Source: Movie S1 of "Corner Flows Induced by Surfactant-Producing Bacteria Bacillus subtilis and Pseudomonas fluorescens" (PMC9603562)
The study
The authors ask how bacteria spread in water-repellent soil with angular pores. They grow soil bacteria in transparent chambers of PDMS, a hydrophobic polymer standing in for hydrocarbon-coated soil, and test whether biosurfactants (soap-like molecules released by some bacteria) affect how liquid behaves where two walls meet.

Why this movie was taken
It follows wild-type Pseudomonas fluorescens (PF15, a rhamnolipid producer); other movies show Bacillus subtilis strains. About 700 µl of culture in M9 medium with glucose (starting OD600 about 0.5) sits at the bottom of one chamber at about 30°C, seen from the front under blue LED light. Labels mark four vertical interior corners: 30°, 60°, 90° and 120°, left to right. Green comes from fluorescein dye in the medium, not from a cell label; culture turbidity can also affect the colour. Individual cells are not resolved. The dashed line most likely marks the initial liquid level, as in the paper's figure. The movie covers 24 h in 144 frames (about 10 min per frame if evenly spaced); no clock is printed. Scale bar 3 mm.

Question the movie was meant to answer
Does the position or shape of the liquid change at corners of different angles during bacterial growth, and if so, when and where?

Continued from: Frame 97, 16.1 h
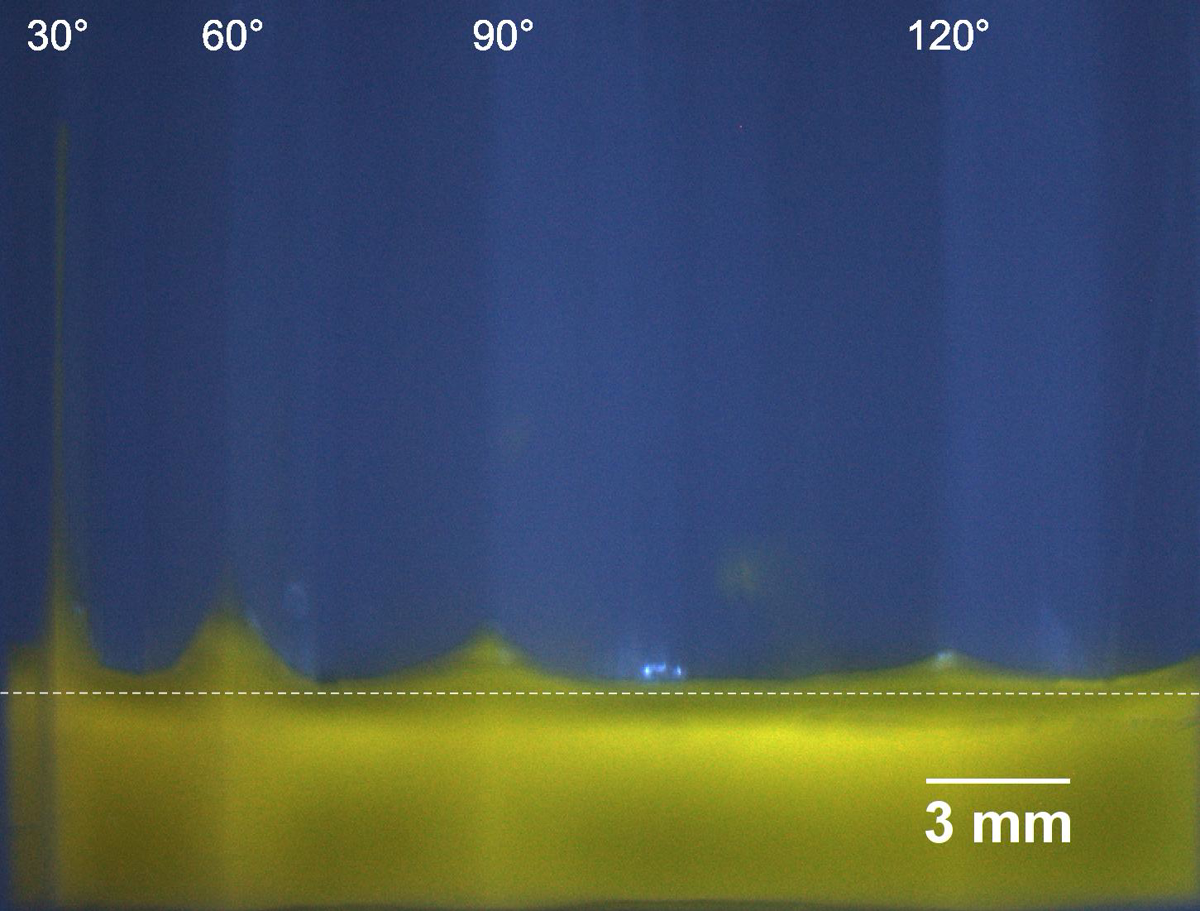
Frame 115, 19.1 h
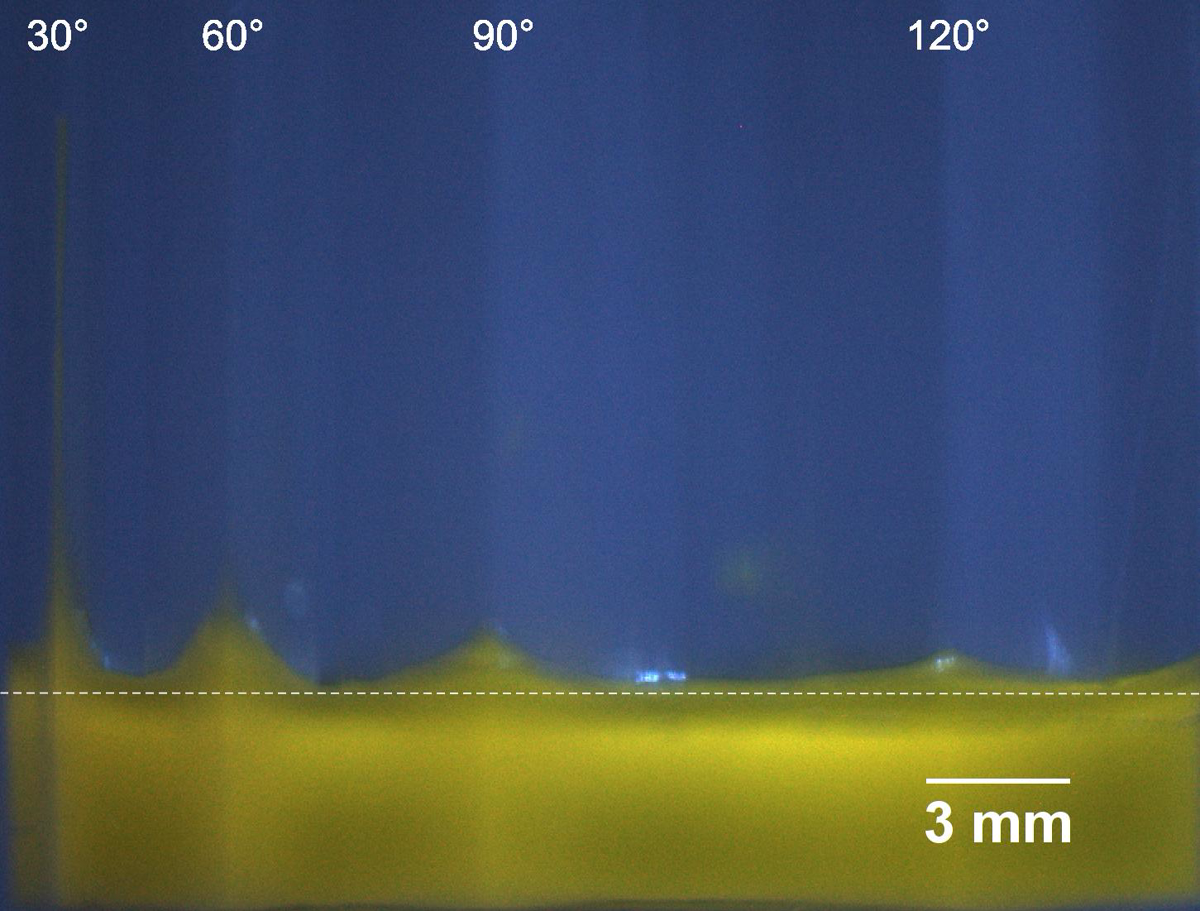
The culture is still near capillary steady state, although its sharpest corner is creeping upward. The 30° filament ends about 12.0 mm above the line, a gain of roughly 0.2 mm in three hours. That is small beside the faintness of its tip, but it continues the same slow, unreversed drift seen since 13.6 h. A tip that edges forward probably reflects slow conditioning of the PDMS by rhamnolipid, or a pinned edge giving way, rather than renewed wetting of the whole pool.

The 60° corner keeps only its short spike, and 90° and 120° keep blunt peaks, so any further secretion has not visibly carried the liquid clearly past the 60° threshold. The pool continues to sink slightly: its edge between the corners drops by less than 0.1 mm, as does the top of its brighter, probably deeper medium. Evaporation is likelier than drainage into the filament, which holds very little liquid. Persistence of the filament despite such loss suggests that the corner stays supplied or strongly pinned.

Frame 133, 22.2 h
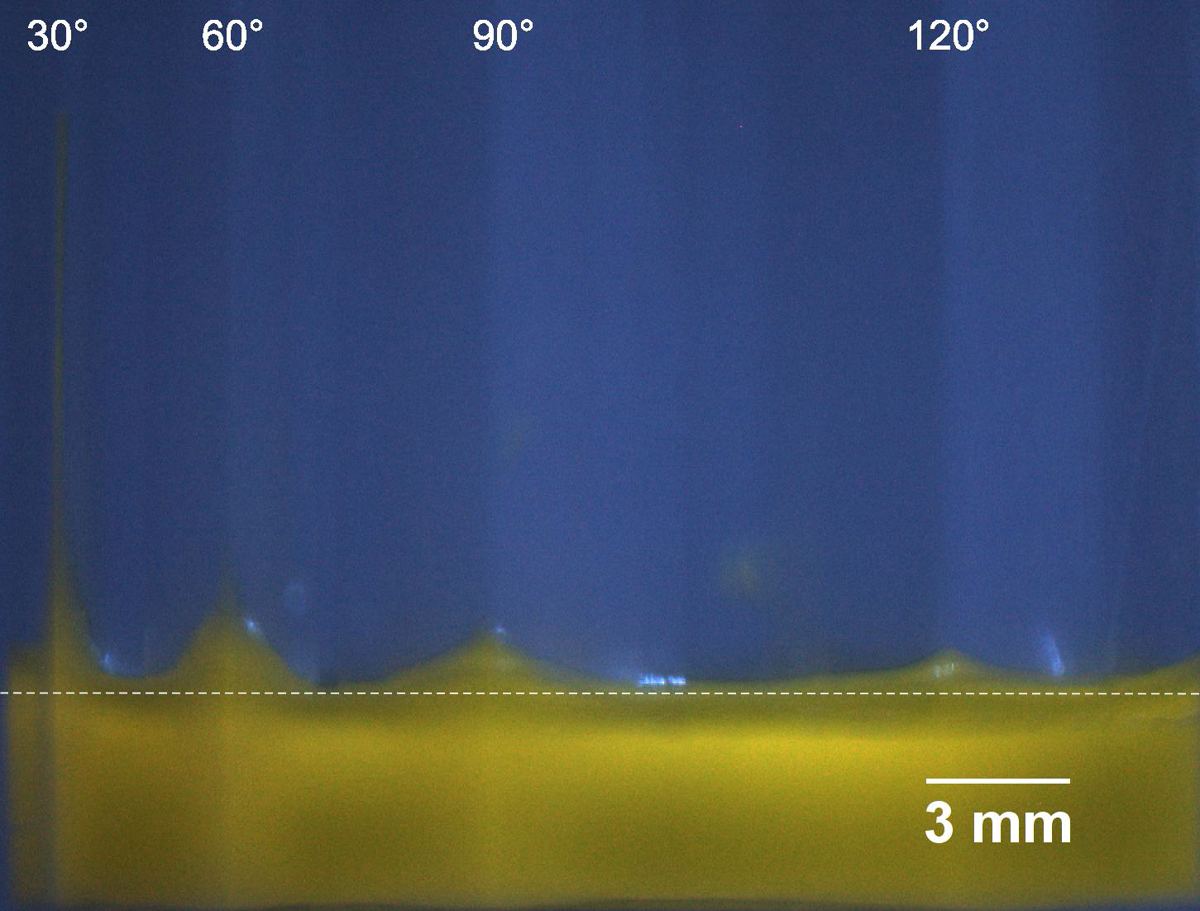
The culture is slowly losing volume from its pool while the corners hold their liquid. Between the 90° and 120° corners, the surface edge sinks by up to about 0.1 mm, and the boundary of the brighter, probably deeper medium below it also drops by about 0.1 mm, gradually over the three hours. The edge between 30° and 60° falls by a similar amount. Evaporation is the likeliest cause, since no corner gains enough liquid to account for it.

The 30° filament does not fall with the pool; its faint tip creeps on to about 12.1 mm above the line, a gain of only 0.1 mm or so. The 60°, 90° and 120° peaks nearly keep their heights, and the faint 60° spike reaches roughly 3 mm at most. Rhamnolipid already adsorbed on the PDMS, together with pinned liquid edges, probably holds them there. Evaporation should concentrate dissolved surfactant, yet 60° still sends up no long filament, consistent with wetting having nearly reached its limit. Whether the cells are still secreting remains unseen.

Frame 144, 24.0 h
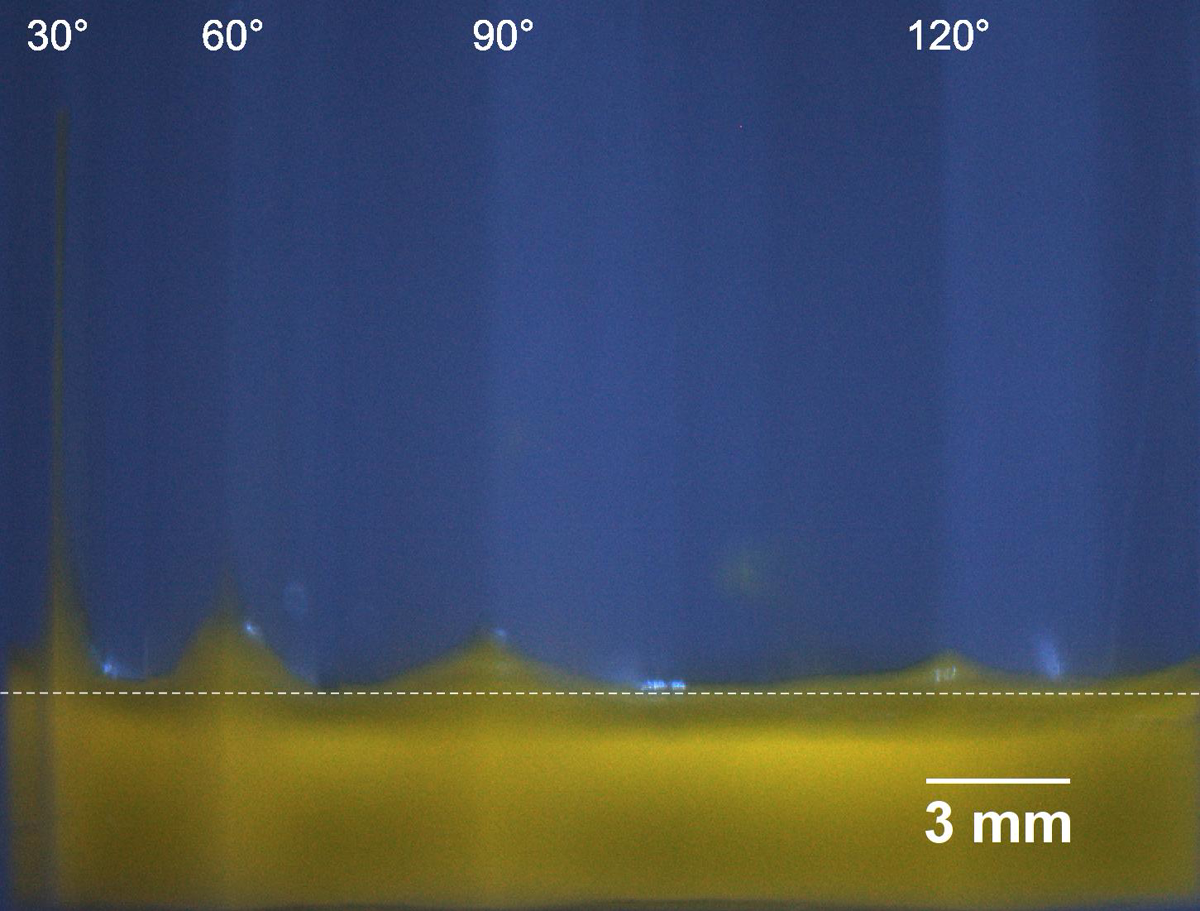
The culture ends the day still slowly losing liquid from its pool, while surfactant-conditioned corners hold what they gained. Between the 90° and 120° corners the pool sinks gradually by less than another 0.1 mm, again most likely by evaporation. The 30° filament does not follow it down: its faint tip ends about 12.1 to 12.2 mm above the line, at most 0.1 mm higher and within uncertainty. The 60°, 90° and 120° peaks stay nearly level, and 60° ends with a short, faint spike rather than a long filament.

Over 24 h the medium thus passed from avoiding corners, to refilling them, to climbing far only in the sharpest. That sequence fits one contact angle falling from above 90° to between roughly 60° and 75°, then nearly levelling off, probably through rhamnolipid. The spike that grew at 60° after 8.4 h suggests that the final angle lies near the lower end of that range. This movie alone cannot assign the cause to rhamnolipid, show whether secretion continues, or reveal whether cells entered the filament.

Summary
The cells live in a pool whose shape depends on how well their medium wets PDMS. *P. fluorescens* probably changes that wetting by releasing rhamnolipid, which adsorbs at the liquid's surfaces and lowers the contact angle. Corner geometry then decides where capillarity can pull liquid upward.

At 0 h the medium drew back from the 30°, 60° and 90° corners. It refilled 90° first (about 1.4 h), then 60° (by 3.2 h) and 30° (3.9–4.2 h), and was nearly level at 4.5 h. From 5.0 h the order reversed, with 30° climbing first. From about 6.0 h a filament grew there in two bursts (6.7–7.4 h and 9.1–9.9 h), reaching about 7.4 mm above the line at 8.4 h and 11.2 mm at 10.6 h, then creeping to 12.1–12.2 mm at 24 h. The other corners kept bounded peaks, though a faint spike grew at 60° from 8.4 h, to roughly 3 mm. The pool sank slowly from about 8 h, probably by evaporation. One contact angle falling from above 90° to roughly 60–75° explains the climbing sequence.

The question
Yes: liquid position and shape change at the corners, and the response depends on angle. The movie answers what, when and where clearly. The 0 h frame shows exclusion from the sharper corners. The 8.4 h frame shows a long filament only at 30°, with peaks of about 2.3, 1.2 and 0.8 mm at 60°, 90° and 120°. The 13.6, 19.1 and 24.0 h frames show that this pattern lasts, with little further climb.

The cause is answered only partly. This movie has no control of its own. The study's separate film of a surfactin-deficient *B. subtilis* mutant refills the 60° corner late (about 6.7 h), leaves 30° dry and never climbs, while its surfactin-producing wild type climbs. That supports surfactant as the cause of climbing, though not of all refilling, and it does not test rhamnolipid in *P. fluorescens*. Rising dye also does not show that cells rose.

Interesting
1. The 60° corner never sends up a long filament: its rise slows near 7 h, and only a short spike is added over the next 17 h. Wetting may saturate above the critical micelle concentration, or secretion may stop. Surfactin-producing *B. subtilis* ends with a similar 60° spike and a 30° filament of about 11.7 mm, so corner geometry may set the limits. I am confident of the slowdown, not its cause. Timed surface tension, contact angle and rhamnolipid measurements would separate these, as would adding rhamnolipid at 12 h or measuring corner rounding.

2. Fluorescein emission dims throughout the pool from about 6 to 24 h, and mainly loses its shorter wavelengths. Acid can weaken fluorescein and slightly alter its spectrum [PMC10934543], and *P. fluorescens* can acidify glucose medium by making gluconic acid [PMC3626644]. Both *B. subtilis* cultures show a similar shift, however, so nothing special to pseudomonads is needed: turbidity, cell pigments, other acids or bleaching could contribute. Confidence is low. A pH probe, cell-free dye control and glucose dehydrogenase mutant would test it.

3. Bright flecks appear along the liquid's edge between 90° and 120° from about 10 h, brighten sharply at 15–17 h and spread to the flanks of the 60° peak by 18–22 h. They could be cells or matrix deposited at the oxygen-rich contact line, or merely droplets or reflections. Similar flecks appear in both *B. subtilis* films, including the mutant that never climbs, so they are not a sign of rhamnolipid or corner flow. Confidence is very low. Labelled cells and matrix stains would tell, and would also show whether bacteria occupy the filament.

